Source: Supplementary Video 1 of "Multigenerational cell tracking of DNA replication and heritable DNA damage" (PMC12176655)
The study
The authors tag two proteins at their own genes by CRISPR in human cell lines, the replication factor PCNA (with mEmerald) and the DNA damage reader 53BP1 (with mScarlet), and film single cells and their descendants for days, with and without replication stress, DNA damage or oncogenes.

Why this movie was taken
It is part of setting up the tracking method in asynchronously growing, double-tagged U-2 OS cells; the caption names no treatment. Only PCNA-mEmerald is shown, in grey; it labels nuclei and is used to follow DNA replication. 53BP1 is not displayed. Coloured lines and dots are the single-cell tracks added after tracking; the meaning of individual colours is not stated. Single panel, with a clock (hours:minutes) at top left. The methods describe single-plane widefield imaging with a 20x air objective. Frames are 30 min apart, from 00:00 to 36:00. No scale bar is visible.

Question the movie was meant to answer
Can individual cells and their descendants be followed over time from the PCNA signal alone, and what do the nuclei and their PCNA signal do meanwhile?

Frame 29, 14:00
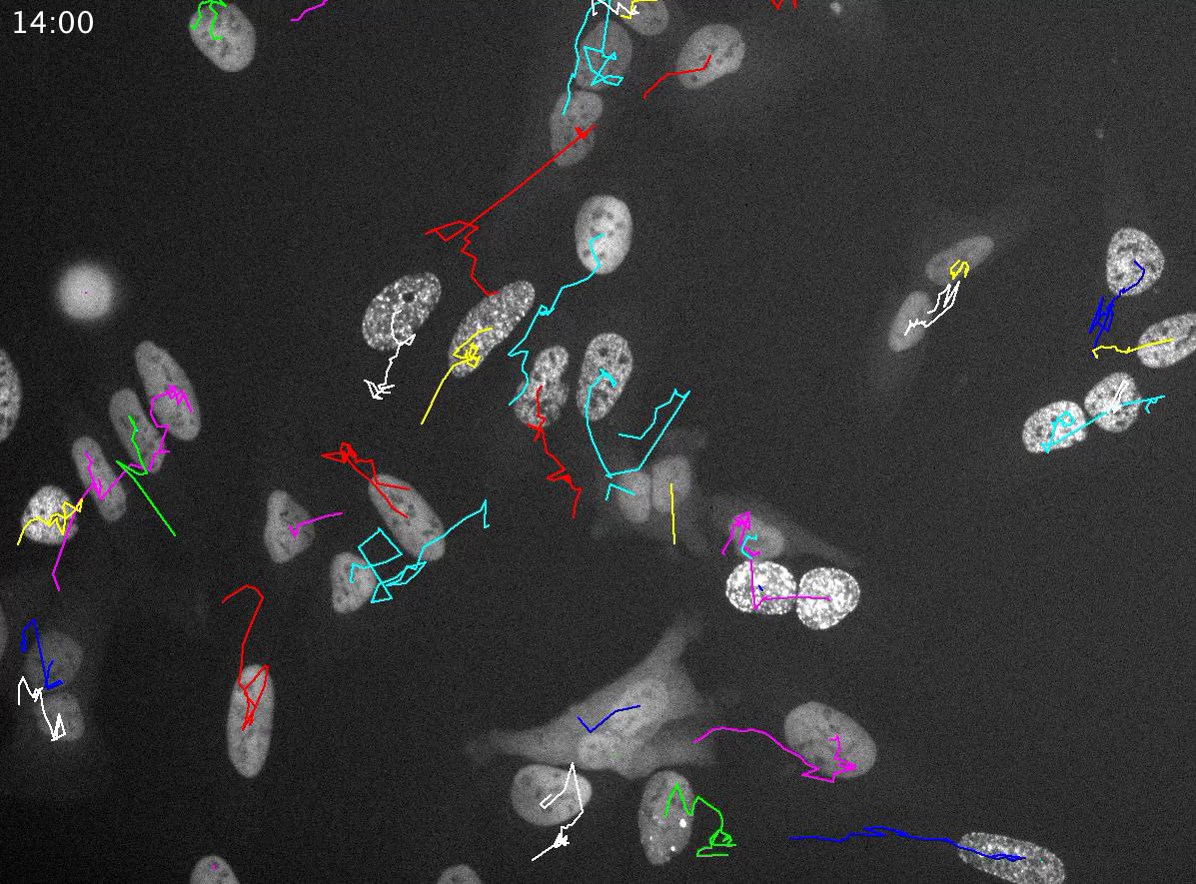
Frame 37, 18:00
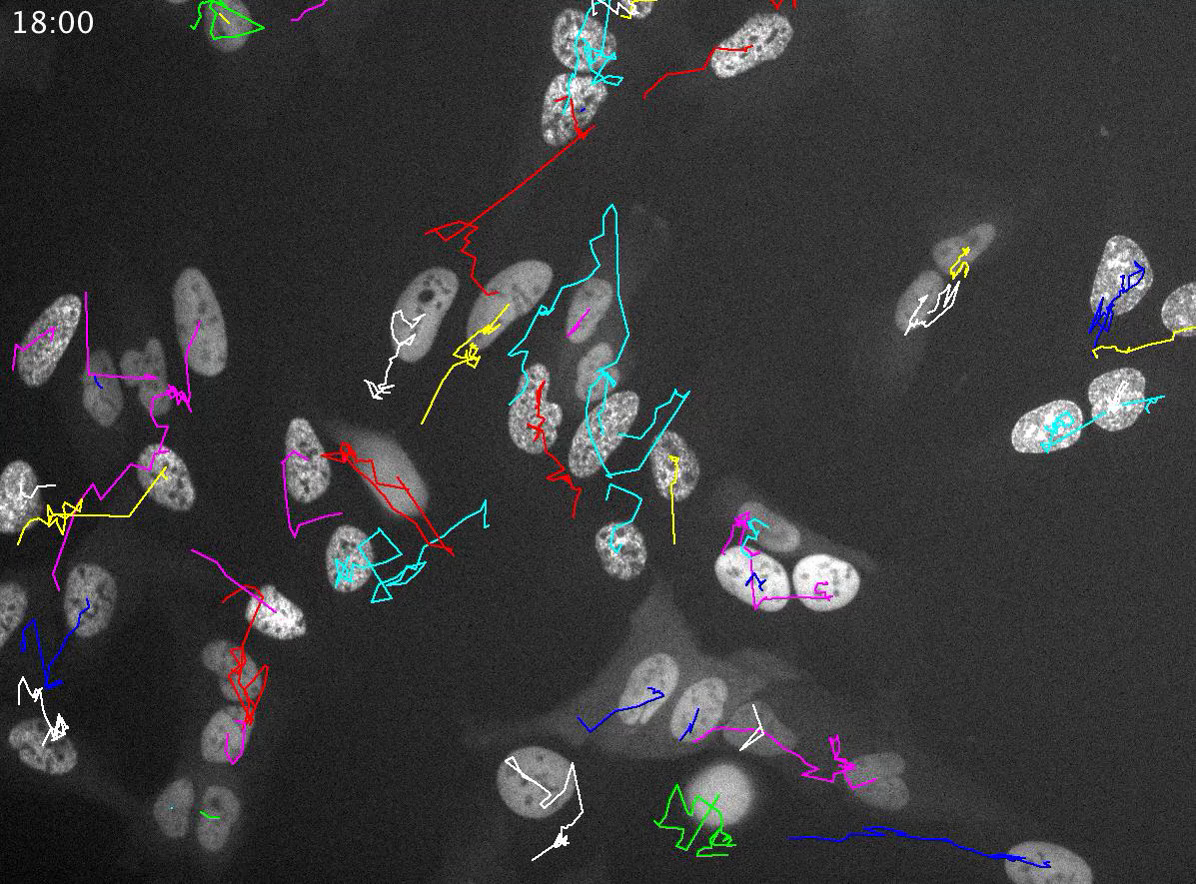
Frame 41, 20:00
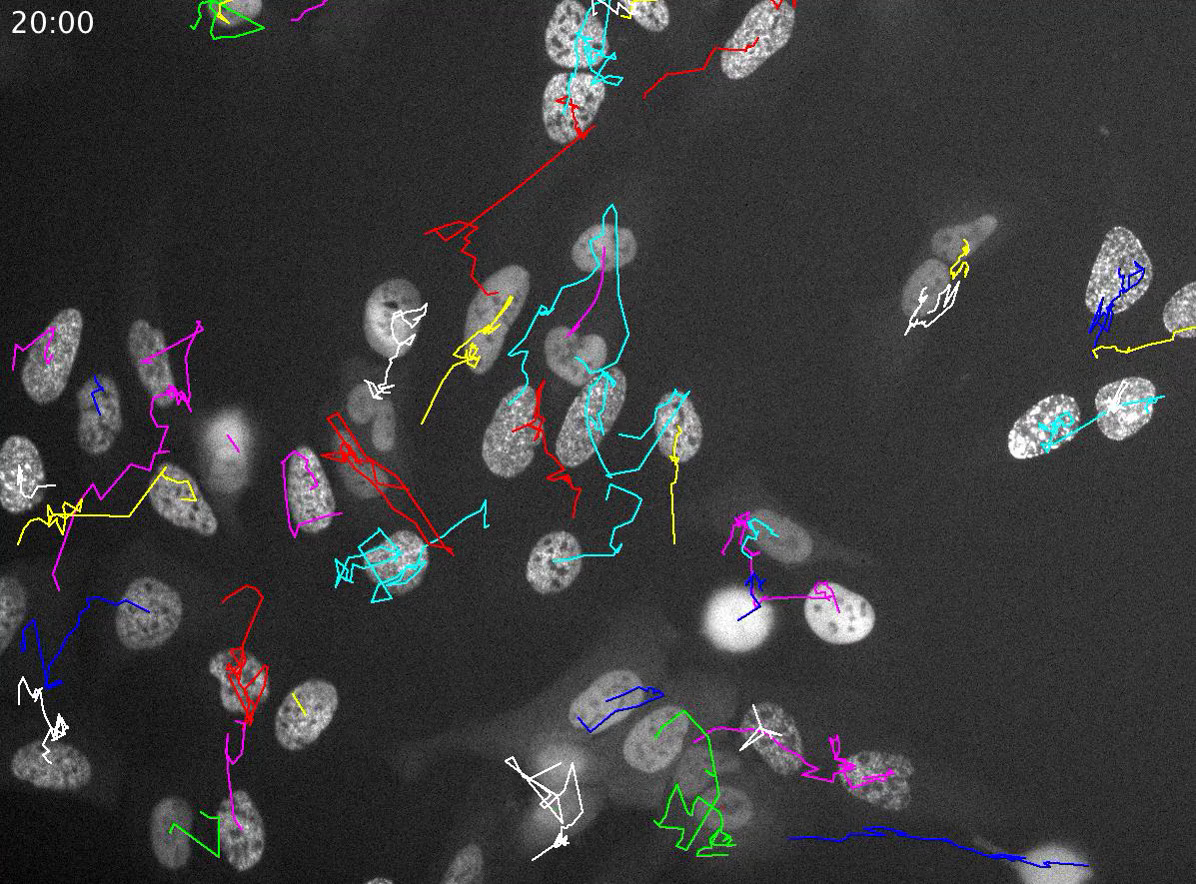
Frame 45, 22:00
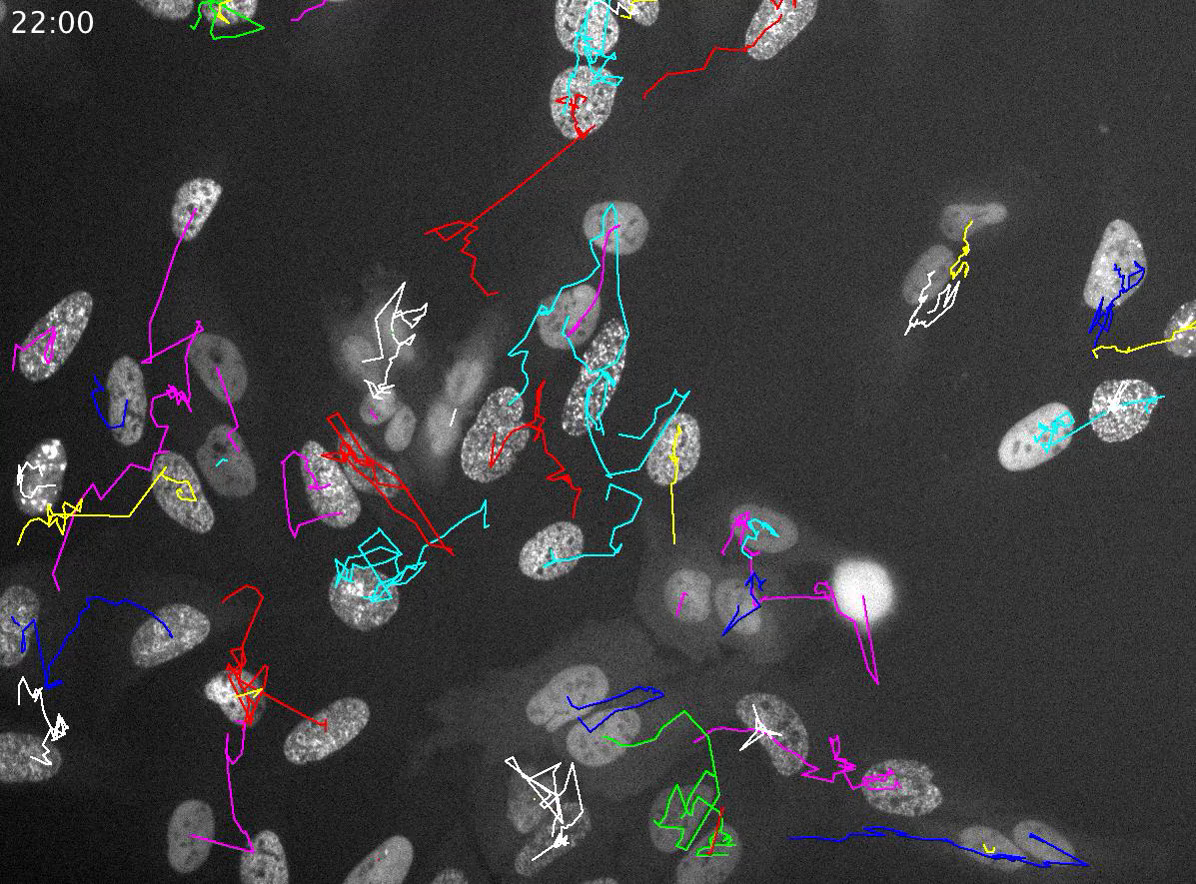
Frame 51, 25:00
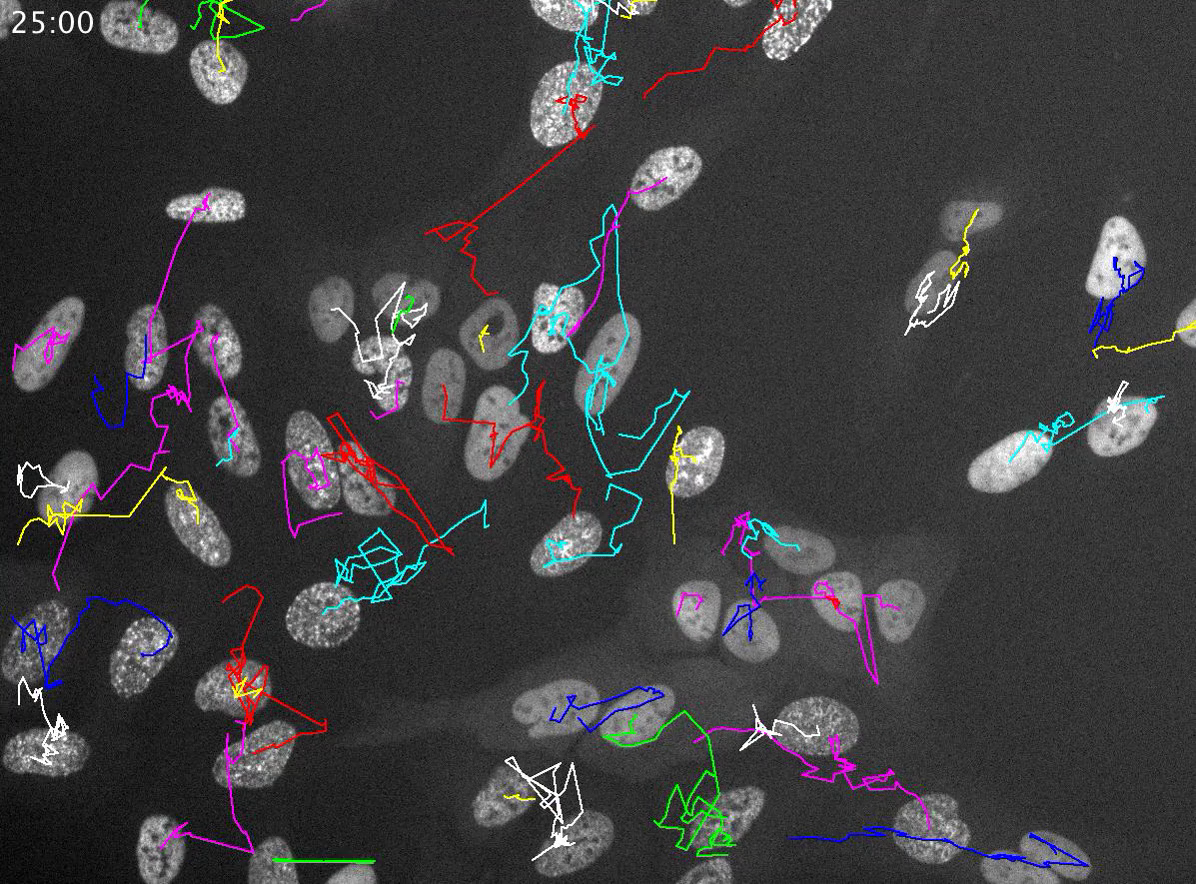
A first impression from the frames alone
Sisters start S phase almost together but leave it 1 to 2 h apart, so desynchrony arises during replication. Seen: the lobed nucleus and its sister are both granular by 12:00, turn smooth by about 24:30 and 23:30, and release PCNA at about 29:30 and 27:30. The bright pair enters S at 03:30 and 04:00, turns smooth by 15:00 and 16:00, and rounds by 20:00 and 22:00. The daughters born at 13:30 are both granular by 18:00. One is smooth by 28:30 and round by 32:30; the other is smooth by about 31:00 and apparently divided by 34:30. These give near-complete generations of roughly 19 to 23 h that the notes did not assemble. In two pairs the gap grows in G2. In the third it is only carried over, so a slow S phase need not lengthen G2. Inference: local replication difficulty, unequal DNA content or unequal replication-factor inheritance in one sister could cause the divergence. The lobed, possibly missegregated nucleus is the slower one in its pair.

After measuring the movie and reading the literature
Sister cells drift apart throughout their cycle
In this film, most of seven untreated human sister pairs drift one to four hours apart by their next division, but the drift builds up in every phase of the cycle and DNA copying is not its special source.

The first reader proposed that sister cells start replication together and lose synchrony while copying DNA. Tests of the proposed causes cannot be run, since DNA content and 53BP1 are not shown. The test that can be run, a larger sample, goes against the claim.

PCNA marks the events: smooth nuclei turn granular at S entry, show a few large foci late in S, then go smooth and round. By eye, the three named pairs have gaps at entry, exit and rounding of about 0.5/1/2, 0.5/1/2 and 0/2-2.5/1.75 h. This matches the reader. An automatic bright-pixel measure agrees on entry and on the third pair, but at a 4% cut-off puts the first two exits only 0.5 h apart. Their extra half hour is within error.

I added four pairs. By eye the gap widens during S in 6 of 7 pairs, by 1 h or more in 3 of 7, and widens further by rounding in 5 of 7. Means are 0.57, 1.43 and 2.04 h. By the automatic measure S widens the gap in 2 of 5 to 4 of 6 pairs, depending on cut-off. Two of the new pairs are already 1 and 1.5 h apart at entry.

In this movie S does add the most hours. But S is the longest phase, and scaled as random drift the three phases are alike. Growth across S is borderline against random signs (p = 0.06).

The paper itself plots this. Fig. 1j marks G1, S and G2 in both daughters of untreated lineages. From low-resolution readings of 23 pairs, mean gaps are 0.74 h at S entry, 0.93 h at exit and 1.17 h at division. S widens the gap in 9 of 23 pairs, leaves it in 7 and narrows it in 7 (p = 0.24). Sister S lengths correlate strongly (r = 0.84), and a lag in one phase does not predict a lag in the next. In Extended Data Fig. 3b the gap widens in 2 of 9 pairs and narrows in 6. The text read gives no sister-gap statistic.

The link to the lobed nucleus rests on one cell, with an S phase 0.5-0.75 h longer by eye and no longer in the trace at 4% and 7%.

So the timings are largely real, but they fit small differences accumulating through all phases. That is the known picture from a PCNA study including U2OS cells: sisters resemble each other, and their residual differences are independent between phases. Three of seven pairs with an S difference of at least 1 h remain; whether anything beyond chance causes them is untested.

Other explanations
1. S phase is a special source of sister desynchrony (first reader): about 7%. For: 6 of 7 movie pairs by eye, largest increment in hours. Against: 9 of 23 and 2 of 9 plotted pairs; 2 of 5 to 4 of 6 by the automatic measure.
2. One sister is slower in every phase: about 8%. For: no leader swap in 7 movie pairs; in Fig. 1j the leader at entry is kept at exit in 13 of 15 untied pairs, in Extended Data Fig. 3b in 5 of 6 (a gap that merely carries over predicts this too). Against: no positive link between successive differences in Fig. 1j.
3. Reading error and small-sample chance account for the apparent S effect: about 10%. For: disagreement between eye and automatic measure. Against: the pair born 13:30, R1 and E differ in S length by 1 h or more by eye.
Separate claim: a missegregated nucleus slows S, under 10%. n = 1 of 1 lobed nucleus lagging, with S longer by 0.5-0.75 h by eye and by 0 h in the trace at 4% and 7%. DNA content and 53BP1 are not shown, so untested.
Track swaps: unlikely; nuclei were followed by eye, not by the coloured tracks.

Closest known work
Nearest: PMC6423720 (Chao 2019), opened in parts. Same: PCNA reporter in U2OS (130 cells); sisters' phase durations correlate, residual differences in one phase do not predict those in another. Differs: 10 min frames; gaps at each transition not stated in the passages read, appendix figures not seen. Left as new: only a restatement as sister gaps in seven hand-followed pairs; no new principle.
PMC5464964, opened in parts: endogenous PCNA reporter; 68% of sisters differ in cyclin D1 kinetics and G1 length. Differs: G1, not S exit.
PMC5077699, opened in parts: G1, S and G2 vary, mitosis constant; no sister analysis found.
PMC12271079, not opened (abstract): lineage duration model.

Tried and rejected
Needed tests that cannot be run: 5-10 min frames, DNA content and 53BP1 in the same pairs. Run and against the reader: larger untreated samples. Run and partly against my confirmation: automatic exit timing. Rejected: whole-field segmentation (fragmented nuclei); a sign-flip p of 0.023, because tied pairs had their leader chosen by exit; non-tied value 0.06. Top pair dropped for unclear parentage. R2 yellow exit read by eye only. My earlier use of '5 of 9 keep the leader' as evidence against persistent slowness was wrong: 3 were ties, and 5 of 6 untied pairs keep it.

